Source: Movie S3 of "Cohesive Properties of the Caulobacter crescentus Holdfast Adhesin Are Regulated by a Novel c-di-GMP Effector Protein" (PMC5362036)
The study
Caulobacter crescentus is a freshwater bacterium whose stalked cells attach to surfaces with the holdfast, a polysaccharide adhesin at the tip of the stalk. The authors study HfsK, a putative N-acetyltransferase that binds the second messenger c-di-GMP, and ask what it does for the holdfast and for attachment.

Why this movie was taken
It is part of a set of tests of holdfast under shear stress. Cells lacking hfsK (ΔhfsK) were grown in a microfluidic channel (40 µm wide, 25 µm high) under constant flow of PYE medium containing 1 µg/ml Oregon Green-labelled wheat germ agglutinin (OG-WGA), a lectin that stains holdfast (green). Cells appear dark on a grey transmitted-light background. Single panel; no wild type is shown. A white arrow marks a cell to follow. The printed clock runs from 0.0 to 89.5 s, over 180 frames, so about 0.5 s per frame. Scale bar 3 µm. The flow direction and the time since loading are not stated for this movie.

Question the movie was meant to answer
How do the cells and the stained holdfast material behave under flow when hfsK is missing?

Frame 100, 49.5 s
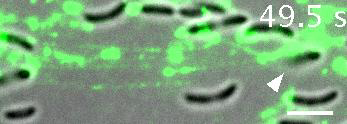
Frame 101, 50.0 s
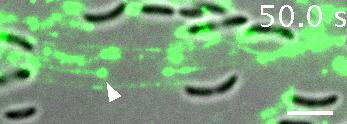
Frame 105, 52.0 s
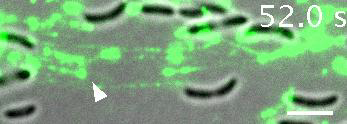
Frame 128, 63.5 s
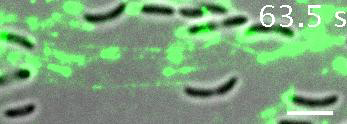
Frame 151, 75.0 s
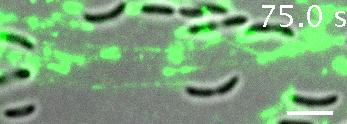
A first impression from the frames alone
A holdfast thread appears to store recoverable strain of about tenfold, then recoil and shorten against the probable flow. Seen: the hazy line and the cell vanish between consecutive frames while a blob with a strand about 4 µm long appears on nearly the same course. The strand then shortens to a rod of about 1.5 µm and stops. Inference: a tether of about 16 µm recovered most of its extension, the larger part in under 0.5 s. If the tethered cell lay downstream of the anchor, the contraction worked against drag. That fits a rubber-like network that keeps a remembered short shape, rather than fluid slime drawn out irreversibly. Spreading the rod's apparent volume over 16 µm would give a thread of order 0.1 µm across, below optical resolution. This would explain the faint line and suggests other apparently untethered cells may hang on threads that cannot be seen.

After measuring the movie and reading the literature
Stretched bacterial glue thread snaps back after breaking
In one recorded event, a bacterium dangling in flow on a long thread of its own glue is torn away and the thread shrinks most of the way to its anchor within half a second, then creeps into a short rod, a rubber-band-like recoil that the authors themselves reported.

The strain lacks HfsK and its holdfast, the glue at the cell pole, is pulled out by flow. One marked cell hangs, pole blurred, at the far end of a faint stained line. The first reader proposed that this line is a stretched thread that recoils and shortens.

What cannot be tested comes first. This is one event in one movie; Movie S1 shows no recoil and Movie S2 has no fluorescence. There is no wild type, no unstained control and no flow marker. So neither the role of HfsK nor the molecular cause of elasticity can be judged here.

What is seen is solid. The line is there from frame 1, loses most of its label between frames 100 and 101 and reaches its new floor by about frame 105, while neighbouring lines do not step. The cell goes in the same step. A strand with a terminal blob then reaches 4.2 µm from the anchor and shortens to about 1.5 µm. The result holds at eight threshold and smoothing settings, with an end length of 1.4-1.6 µm, and two time constants (about 0.4 and 8 s) always fit best, although the fast one rests on about three frames. Nearby deposits barely move.

Several measurements went against the fuller claim. The line can be followed to 11.4 µm, not 16. The strand appears about 0.6 µm below the old line. Label gained over label lost ranges from 0.9 to 3.4 with threshold, in partly saturated pixels, so conservation of material is not shown and a share from the cell pole is possible, though the pole box lost little. The only mobile cell moves right, then partly back. Recoil against flow therefore rests on the flow arrow in Fig. 2C and on gliding in Movie S1. The unstretched length is unknown; 'tenfold strain' becomes a shortening of about 7-8 fold seen, 10 fold inferred.

The best reading is viscoelastic recoil of a broken thread. The slow phase argues against an ideal rubber. Interfacial tension or lectin crosslinking could contribute.

None of the core finding is new. The authors write that cells dangled on filaments which, on rupture, 'bounced back like a released rubber band', citing this movie, whose legend calls the holdfast elastic and condensed after rupture. Fig. 5E shows a similar filament in a high c-di-GMP strain. AFM has shown wild-type holdfast to be elastic, and E. coli pili contract against flow in two phases. What remains is a time course from a single event.

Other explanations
1. Interfacial-tension retraction of a viscous thread. For: terminal blob, beaded neighbouring lines, fresh holdfast described as a viscous fluid that wets glass (PMC3689610). Against: the rod stays elongated with almost no further shortening for the last 15 s and neighbouring deposits keep their irregular shape. About 0.1 as main driver; a contribution is not excluded.
2. Blob is holdfast from the cell pole, pulled back. For: the pole was out of focus, and at higher thresholds the rod holds up to 3.4 times the label lost from the line, leaving room for another source. Against: the pole box loses only about 1,240 units against a gain of 28,000-34,000. About 0.15 as main source of label; it would still need an elastic thread to bring it back.
3. Unrelated debris. Against: coincidence with loss of cell and line, and a strand leading to the anchor. About 0.02.
4. Splice, drift, bleaching or bleach correction (allowed by Text S1). Against: control lines and deposits steady. About 0.01.
5. WGA lectin crosslinks the thread and adds elasticity. WGA is multivalent (established knowledge) and always present. Untested; about 0.3 as a meaningful contribution alongside recoil.

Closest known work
Nearest: PMC5362036 (source; opened in passages): same event and same reading (dangling cells, elastic, rubber band, condensed holdfast). Left as new: only the numbers for this one event.
PMC5801468 (opened in passages): purified cured wild-type holdfast is an elastic solid core with a soft viscoelastic outer layer by AFM; indentation, not micrometre stretching.
PMC3689610 (opened in passages): fresh holdfast behaves as a viscous fluid; cites Li et al. 2005 on holdfast elasticity, which I did not open.
PMC8449245 (opened in passages): thread-like fibres in Hirschia ΔhfsH, spread holdfast in C. crescentus ΔhfsK; no recoil in those passages.
PMC3683016 (opened in passages): E. coli type I pili contract against flow in a fast (about 1 s) then slow phase; a protein pilus after flow reduction, not a broken polysaccharide thread.

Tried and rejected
Step search for other recoils: only the frame-101 event. The other large steps (frames 7-8 and 28) were then looked at frame by frame: cells in the upper row shift over existing deposits, with no retracting thread. Passing cells for flow direction: none trackable. The small mobile cell as a flow marker: it moves right then partly back, so weak. Following the line to the cell pole: lost beyond x about 220. Percentile strand length: unreliable near deposits, replaced by tip distance. Label budget as proof of conservation: dropped, because it varies about threefold with threshold. Power-law, stretched and single-exponential retraction: poorer than two exponentials at all 8 settings. S1 and S2 for repeats: none; in S1 a surface deposit stays put while its cell moves on. Literature searches: no other report of a recoiling holdfast thread among the results.

